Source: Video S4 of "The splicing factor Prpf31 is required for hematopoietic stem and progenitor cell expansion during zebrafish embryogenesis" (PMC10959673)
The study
The authors use a CRISPR/Cas9 prpf31 knockout zebrafish line, predicted to make a truncated Prpf31 protein (a core component of the pre-mRNA splicing machinery), and compare homozygous mutants with wild-type siblings to test whether Prpf31 has a role in embryonic blood formation.

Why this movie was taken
It is one of four live recordings of blood circulation, covering siblings and mutants at 36 hours and at 3 days postfertilization. This one shows a living prpf31-/- embryo at 3 days; the matching sibling is in a separate movie. It is a single panel showing a whole embryo in transmitted light on an Olympus BX53 microscope. No fluorescent marker or stain is described for this recording; dark and yellowish tones are the embryo's own. Frame interval, playback speed and scale are not stated, and no clock or scale bar is visible. Many frames in the file are duplicates (about 122 distinct of 229).

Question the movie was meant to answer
What does blood circulation look like in a live prpf31-/- embryo at 3 days postfertilization, and how does it compare with that of a sibling?

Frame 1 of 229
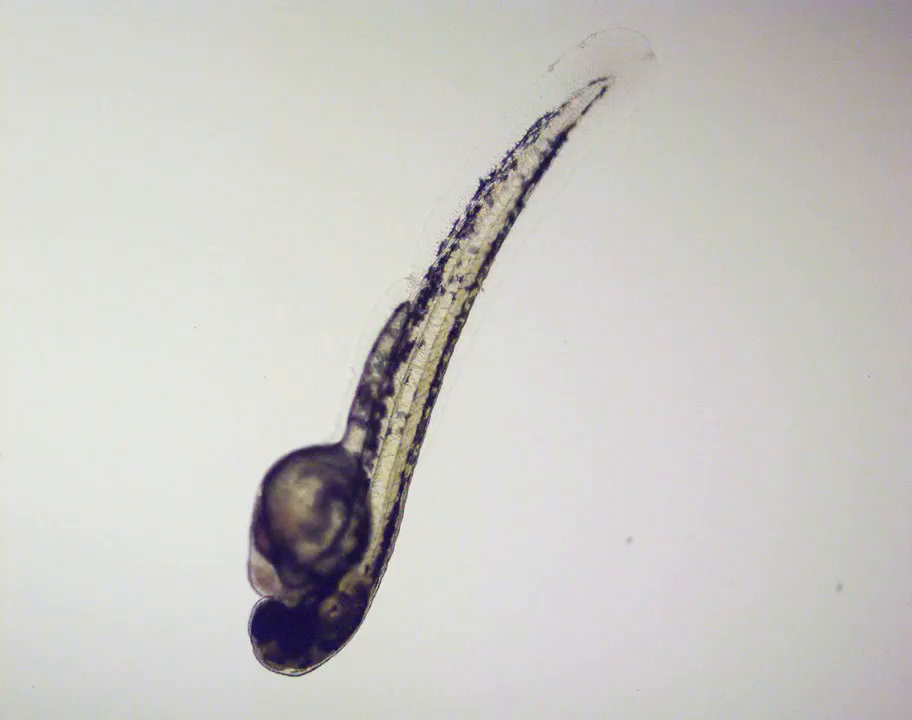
The circulation of this prpf31-/- embryo is a closed loop. The heart, in the pericardial cavity between head and yolk, normally drives blood through the gill arches into the dorsal aorta. Blood returns from the tail by the caudal and cardinal veins, crosses the yolk in the common cardinal veins and re-enters the atrium.

At 3 days, most circulating red cells in zebrafish are primitive erythrocytes, while stem cells born in the aortic wall are settling in the caudal haematopoietic tissue, behind the yolk extension. Prpf31 helps assemble the U4/U6.U5 tri-snRNP needed for splicing, so its loss could starve rapidly dividing blood precursors of correctly processed transcripts, probably once maternal supplies fade. The recording asks whether blood still circulates, and how much.

The embryo has built a segmented trunk, notochord, pigmented eye and melanophores, so development has gone far without normal Prpf31. Its head looks small and bent over a large yolk, and the clear space around the heart suggests mild pericardial swelling, though no sibling is shown here. A faint haemoglobin-like tint in the heart and at the adjoining yolk margin suggests some red cells are present. Beating and flow cannot be judged from one still.

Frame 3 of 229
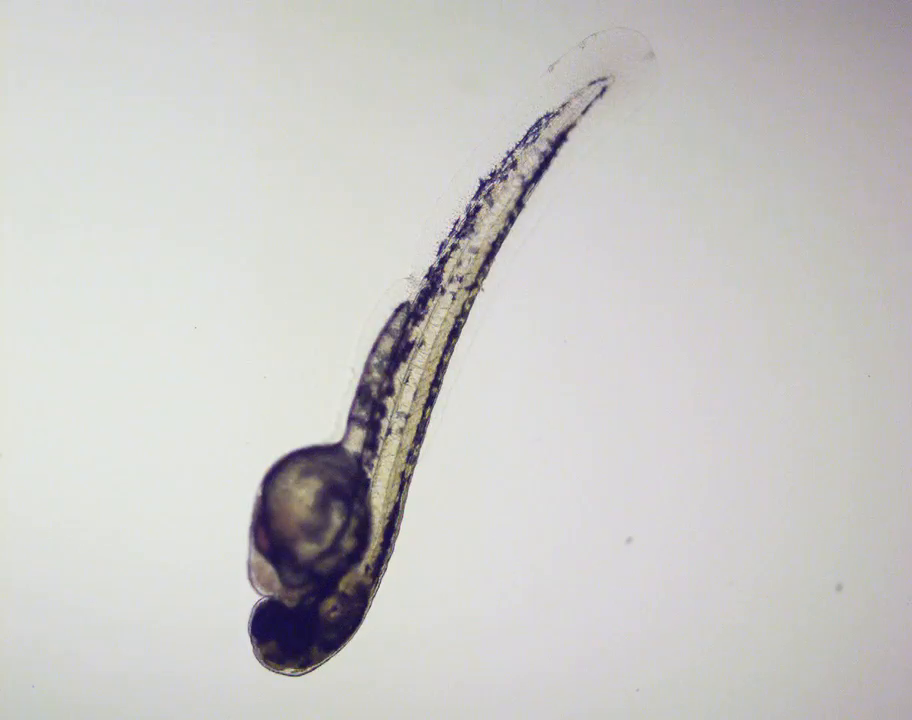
The heart is probably contracting, with the contraction travelling from the yolk end of the tinted chamber toward the head. In the first frame the yolk end was already pale; now that end has largely regained its tint, while the middle and the end nearer the head have paled and the yolk and eye have kept their positions. A wall that squeezes blood onward from the inflow side would clear the chamber in this order, because thinner or displaced blood absorbs less light. That is the normal direction, since venous blood enters over the yolk and leaves toward the head, but two frames cannot separate atrium from ventricle.

The reddish streak along the yolk margin beside the heart persists, which fits haemoglobin-bearing cells in the venous inflow, probably the common cardinal vein or sinus venosus. Blood can collect there whether return is brisk or sluggish, so the streak does not measure flow.

The trunk and tail hold still, so body movement does not explain the change at the heart. No moving blood cells can be followed in the tail vessels, but so short an interval does not show that circulation is absent.

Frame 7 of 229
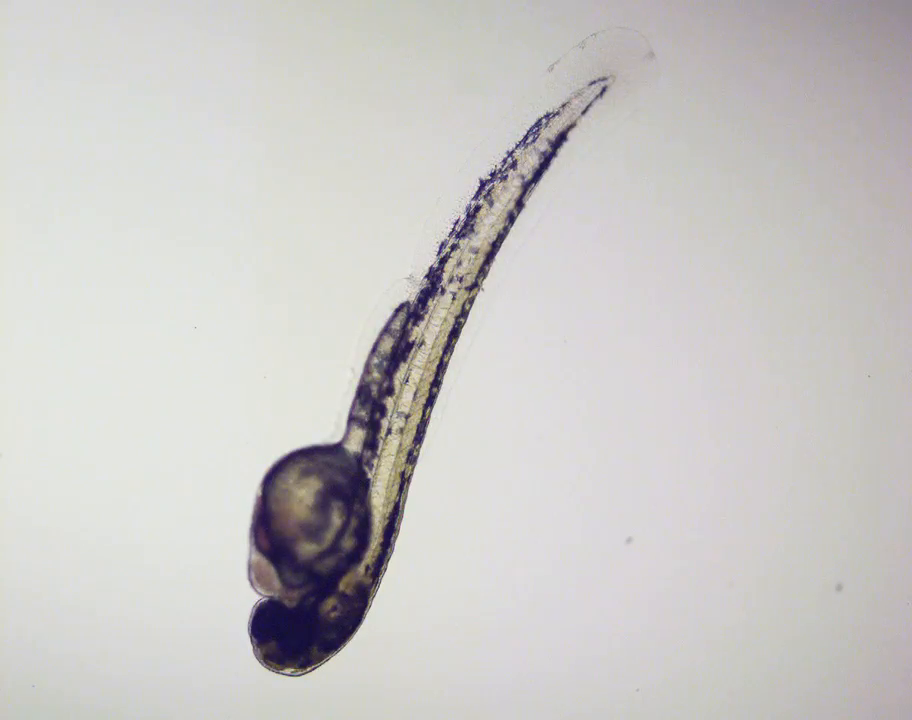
The heart relaxes and refills, which strengthens the earlier reading of a beat. The blood-tinted chamber is again pinker and better outlined against the clear pericardial fluid; its yolk end has regained its tint first and the end nearer the head is still slightly pale, so blood returns in the same order in which it left. The yolk, eye and trunk stay put. A change that reverses like this fits a myocardial wall alternately contracting and relaxing around haemoglobin-bearing blood better than drift or a lasting loss of blood. The valve and the boundary between chambers are not resolved, and one beat gives no rate.

The red streak at the yolk margin persists with no clear change, so erythrocytes probably still occupy the venous inflow. The mutant therefore seems to retain some red cells and a working pump. Neither shows that blood reaches the tail, where no moving cells can be made out.

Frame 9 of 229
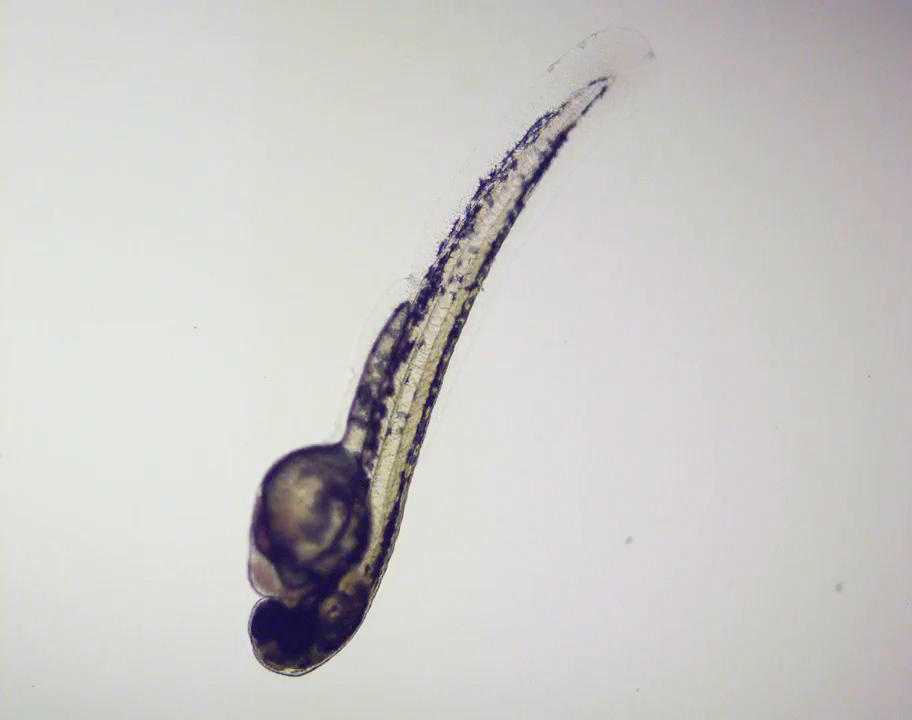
The heart finishes refilling, with no new stroke. The end of the tinted chamber nearer the head deepens a little more, while the yolk end, which regained its tint first, lightens slightly. Blood spreading along a relaxing chamber until its tint evens out would produce that pairing, though both differences are small. The tissue between the chamber and the eye does not change, so there is no sign that blood has moved into it.

The red streak at the yolk margin stays in place, perhaps a little fainter. Its persistence fits haemoglobin-bearing cells held in the venous inflow, but does not show whether they are moving or pooled. The trunk and tail are unchanged and no cells can be followed in the dorsal aorta or caudal vein, so the interval adds nothing on whether the mutant's heart perfuses its tail.

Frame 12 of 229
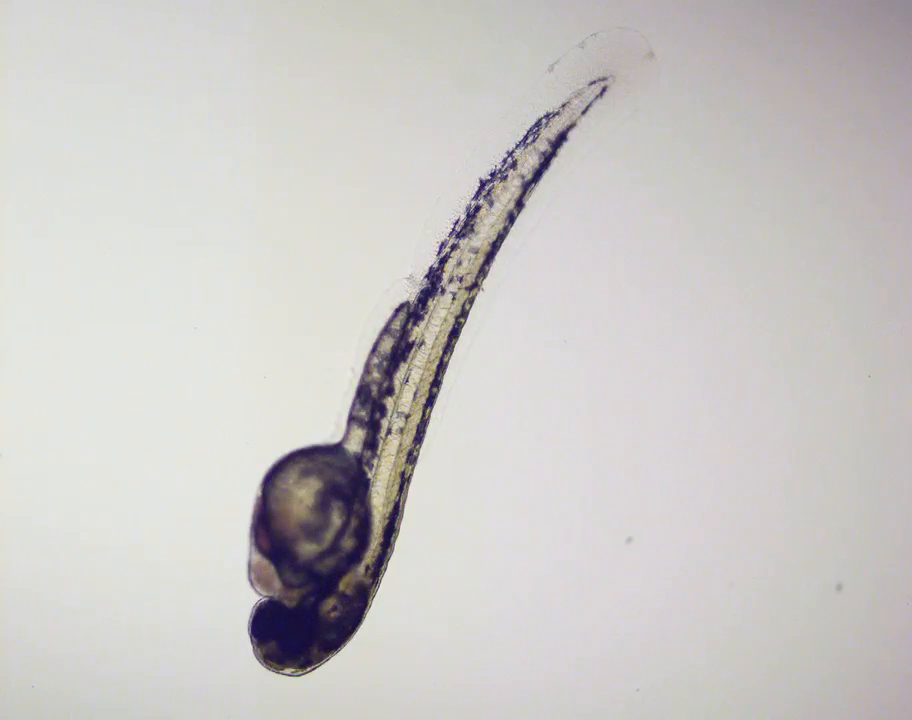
The heart rests between beats. The tinted chamber keeps its outline against the pericardial wall, and the end nearer the head has gained the last of its tint, so blood content is now nearly even along the chamber. This continues the refilling of the previous frames and is not a new stroke. One full paling and recovery has been seen so far, which shows contraction but not yet a rhythm.

The streak at the yolk margin is unchanged in place and tint. Haemoglobin-bearing cells probably still fill the venous inflow, and nothing suggests that they have drained toward the heart.

The trunk and yolk extension hold still, and no blood cells can be followed along the dorsal aorta or the veins below it. Sparse cells or slow flow would look like this over so few frames, so tail perfusion in this mutant remains undetermined.

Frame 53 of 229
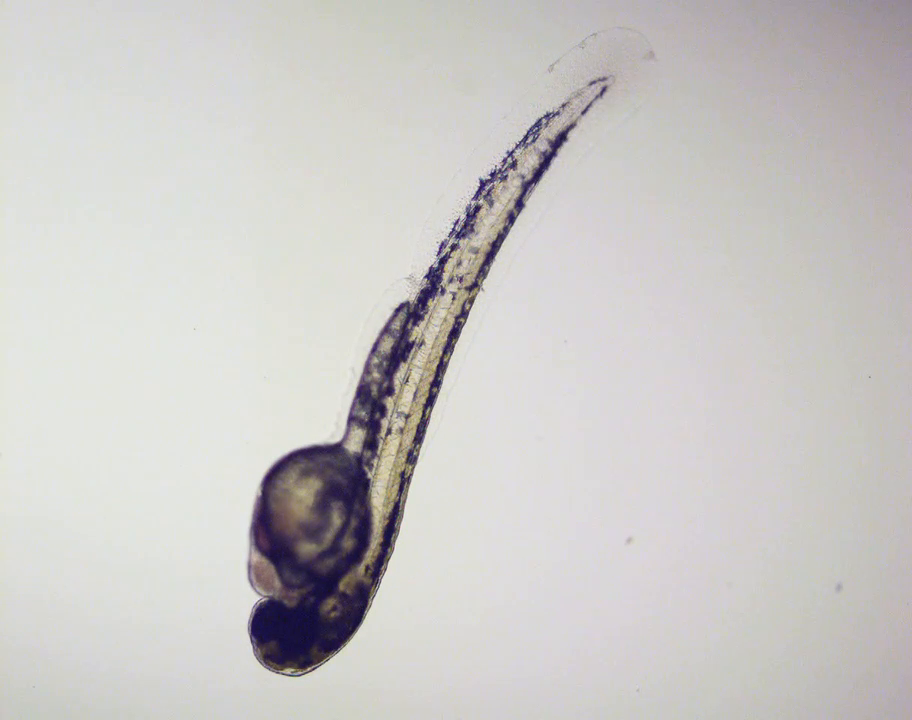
The mutant's heart keeps beating: the tinted chamber has paled and recovered twice more, about 20 frames apart, while the yolk interior, eye and trunk stayed in place. Each paling starts at the yolk end and reaches the end nearer the head two to four frames later, as a contraction wave running from inflow to outflow would. Its cardiomyocytes must still be excitable and contractile, so heart muscle was built despite the prpf31 lesion, perhaps helped by maternal product, since Prpf31 protein persists at a low level in mutants in other work [PMC7913766].

The chamber is back at its resting tint and the pericardial outline has not widened, so there is no sign of the heart losing red cells or of swelling increasing. The streak at the yolk margin is still present.

The dorsal aorta and tail veins still show no moving cells. In a sibling of the same age filmed in the same way, streaming cells are plain in both vessels, so low magnification alone is a poor explanation here. In other work, zebrafish survive several days without circulation [PMC7554775], so the intact-looking trunk does not prove perfusion.

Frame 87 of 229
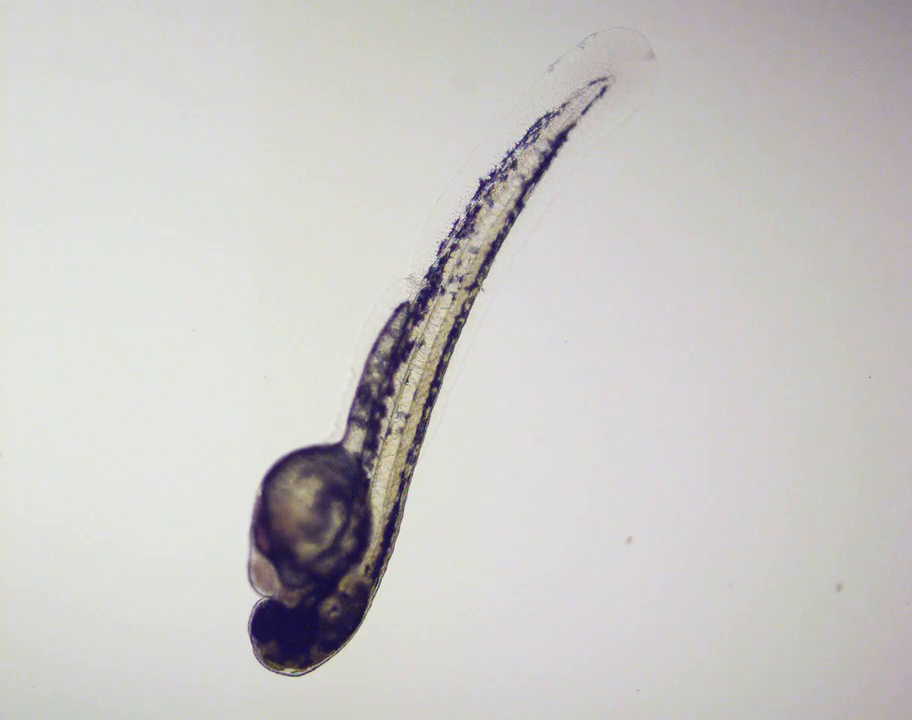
The heart holds a steady working state. It has contracted twice more at the same spacing, and is now refilling after the second beat: the yolk end of the chamber is already dark and the end nearer the head still a little pale. The pericardial outline has not widened. Pacemaking and contraction therefore continue, with no sign of progressive dilation, swelling or loss of red cells from the heart.

Each time the chamber pales, the strip of yolk margin upstream of it darkens and bulges very slightly outward, and a reddish patch over the yolk darkens with it, while the core of the streak lightens a little. Blood probably collects upstream of the chamber during contraction, either because an atrium fills as the ventricle empties or because some blood is pushed backward through a leaky inlet. A small shift of the yolk surface with each beat could contribute.

The trunk stays still, and no cells can be followed in the dorsal aorta or caudal vein. A persistent beat thus still leaves red-cell number unmeasured and gives no sign of blood reaching the tail.

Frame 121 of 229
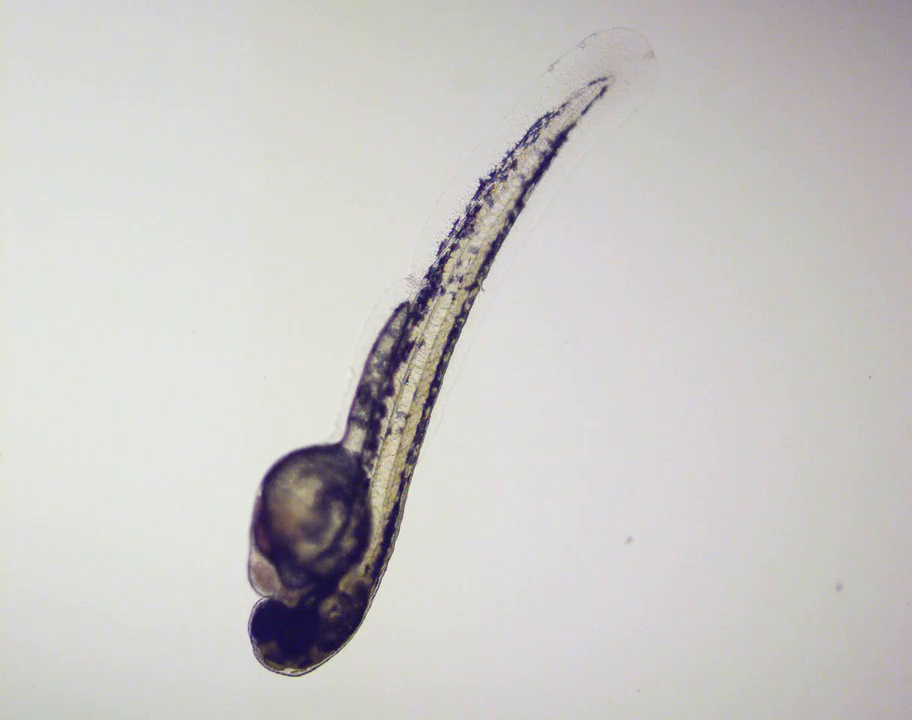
The mutant's heart is beginning another contraction. The chamber has a pink core toward the head and a freshly paled margin toward the yolk; one step earlier the yolk end was still fully tinted. The blood column is therefore being cleared from its inflow end first, as in the earlier beats. One complete beat lies between this contraction and the last one, again about 20 frames from its neighbours, so the rhythm is regular. The medium around the embryo does not vary with it, which makes compression an unlikely cause.

The pericardial outline has not widened. The streak at the yolk margin is present, as is the tinted tissue between chamber and eye, so red cells have not visibly drained from the inflow or heart. With no cells traceable in the trunk vessels, maintained cardiac blood content and a regular beat do not establish through-flow.

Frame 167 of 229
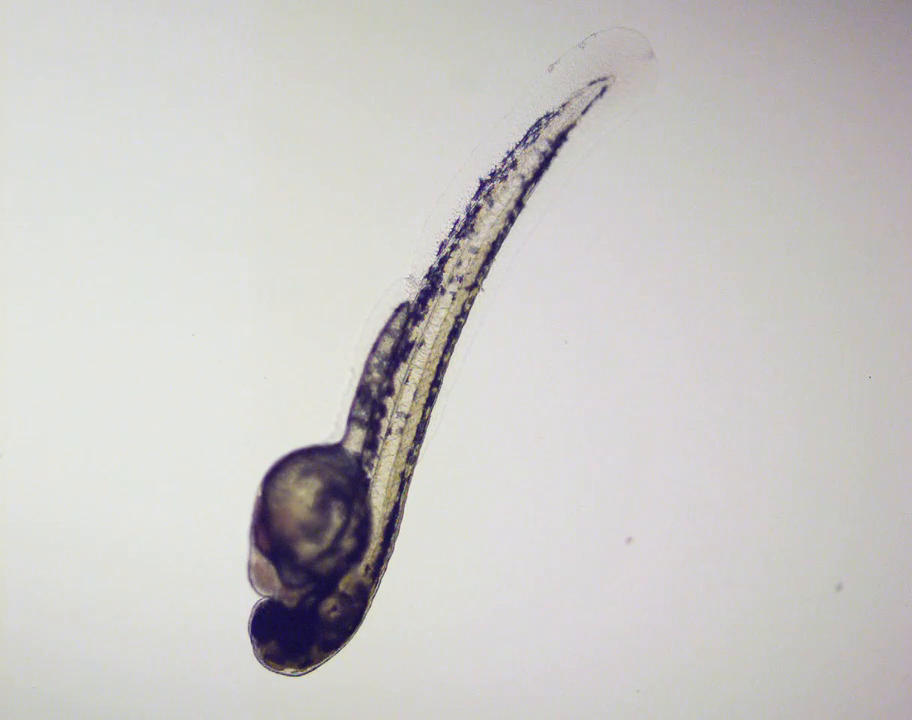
The mutant's heart is back at rest after three more contractions: the one just starting at the previous frame and two others at the same spacing. Its tinted chamber has regained its full extent and resting tint, with a pink core and a thin paler rim toward the yolk. At this resting phase the rim probably reflects heart wall or pericardial fluid around the blood, whereas the broader pale margin of the previous frame belonged to a contraction. The pericardial outline has not widened.

The streak at the yolk margin is still dark red, so haemoglobin-bearing cells probably continue to occupy the inflow or atrium. Blood is neither visibly accumulating nor draining there from beat to beat, which fits balanced inflow and outflow but equally blood rocking in place. The trunk is still, and no cells can be followed in the aorta or tail veins, so the beats leave no visible trace beyond the heart and its inflow.

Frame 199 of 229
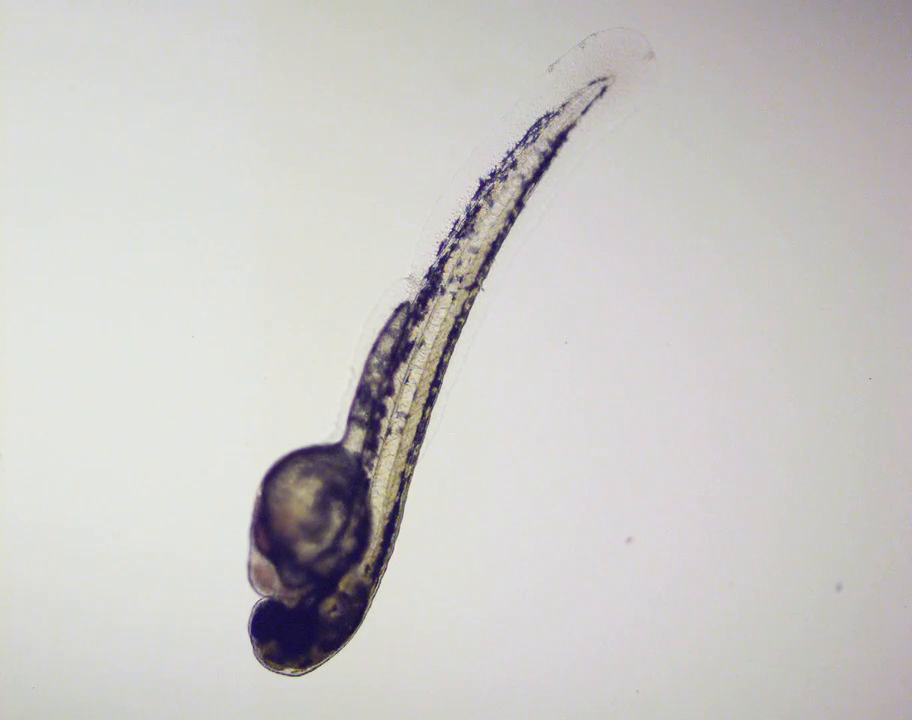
The mutant's heart is starting a new contraction. The tinted blood inside it is more compact and redder toward the head, leaving a broader pale band toward the yolk, while the pericardial outline and eye have not moved. A wall contracting from its inflow end would gather blood toward the outflow in this way, and the earlier beats began with the same pattern. One full contraction has passed since the previous frame, so the beat keeps its spacing. The tint shows blood shifting headward within the heart, but not that it leaves.

The heart is neither swelling nor losing its tint, and the streak at the yolk margin remains unchanged. Haemoglobin-bearing cells therefore probably persist in the heart and its inflow, though tint cannot tell a normal red-cell count from a reduced one. The trunk stays still and no cells can be followed along the aorta or caudal vein, so no flow to the tail is seen.

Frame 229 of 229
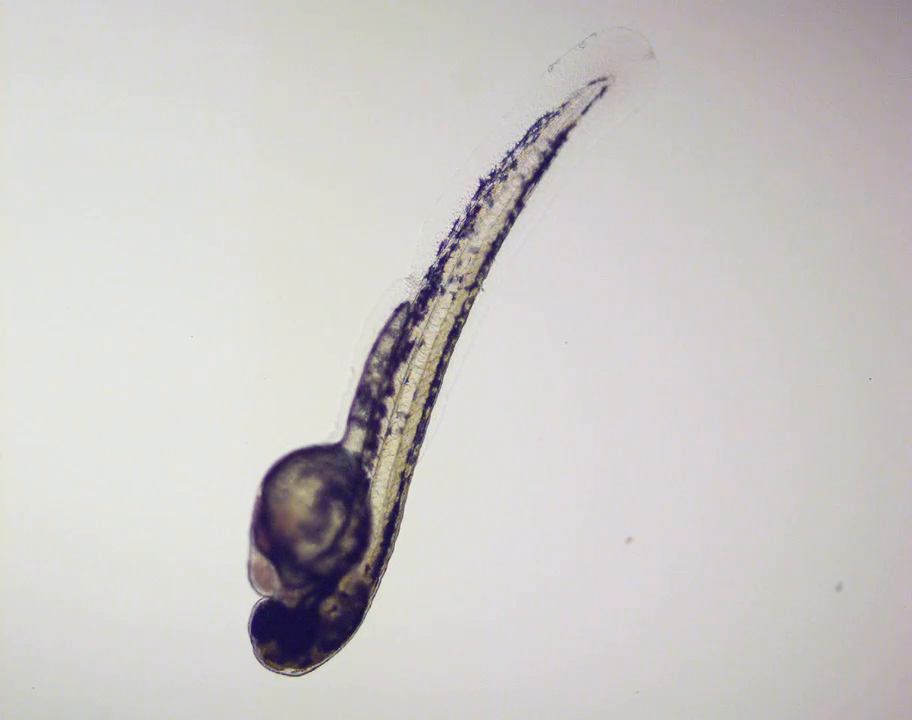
The mutant's heart ends the recording still holding blood and still beating. It has contracted twice since the previous frame and is now at rest: the haemoglobin-tinted region, compact then, extends further toward the yolk and narrows the pale band there, as a relaxing, refilling chamber would, while the pericardial outline and eye stay in place. About twelve contractions in all, 18 to 22 frames apart, show a regular rhythm, although without a frame rate it cannot be turned into beats per minute.

The streak at the yolk margin is still present, so haemoglobin-bearing cells probably persist in the inflow or atrium. Some primitive erythrocytes therefore seem to have formed without normal Prpf31, perhaps using maternal product, though tint cannot show whether their number is reduced.

The trunk stays still and no cells can be followed in the aorta or tail veins at any time. A sibling of the same age shows strong streaming in both, so a regular beat here coexists with trunk flow that is greatly reduced or absent, or carries very few cells.

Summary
A pacemaker triggers heart contraction; valves should turn this into one-way flow into the aorta, with venous blood refilling the atrium. In this prpf31-/- embryo the heart beats regularly. The blood-tinted chamber pales briefly twelve times, near frames 3, 24, 45, 65, 83, 105, 124, 144, 165, 184, 203 and 224, about every 20 frames. The eye, trunk, yolk interior and surrounding medium do not pulse, so this is not compression or drift. In each beat the paling starts at the yolk end and reaches the end nearer the head about two to four frames later; the yolk end also refills first. Each paling is probably a contraction wave from inflow to outflow. As the chamber pales, the yolk margin upstream darkens and bulges very slightly, so the inflow moves with the beat too. The tint returns every time and swelling does not increase by frame 229. No moving cells were detected in the trunk or tail.

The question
Largely answered for this one embryo. The 3-day prpf31-/- heart contains haemoglobin-tinted blood and contracts regularly (paling at frames 1 to 3, refilled by 12, a new contraction starting at 121 and 199, refilled at 229), but blood is seen moving only in the heart and its inflow. In the 3-day sibling movie, red cells stream along the dorsal aorta and the vein below it, and movement also shows in intersegmental and yolk vessels. The same measurement finds no such lines in the mutant, and flow at half the sibling's contrast would have stood out in both trunk vessels. Trunk circulation is therefore strongly reduced, or carries very few cells. The mutant recording is softer and its ventral pigment dense, so sparse or very slow cells could be missed. Red-cell number is unmeasured, and one embryo of each genotype does not show how general the difference is.

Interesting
1. The beat is regular yet the trunk looks unperfused. The sibling's heart beats about every 9.7 distinct images and the mutant's about every 10, so if both were captured at the same rate, slow beating is not the explanation. Too few red cells, a weak stroke or a narrowed vessel could be. A splicing-factor zrsr2 mutant is mildly anaemic at 2 days and lacks stem cells in the caudal haematopoietic tissue at 3 days [PMC9501576], so a blood defect is plausible. Fairly sure of the contrast, unsure of the cause. gata1:DsRed cell counts, o-dianisidine staining and dye angiography in both genotypes would separate these.

2. Contraction runs from the yolk end to the head end of the tinted chamber in essentially every beat, which is the normal direction. Fairly sure of the order; whether it is one chamber or atrium followed by ventricle is unresolved. High-speed imaging with a myocardial reporter would tell.

3. The yolk margin upstream darkens just as the chamber pales, as does a reddish patch over the yolk. This could be an atrium filling while the ventricle empties, backflow through a leaky inlet, or the yolk surface shifting. Sure that it pulses, unsure why. Tracking labelled red cells across the inflow, in siblings too, would test for backflow.

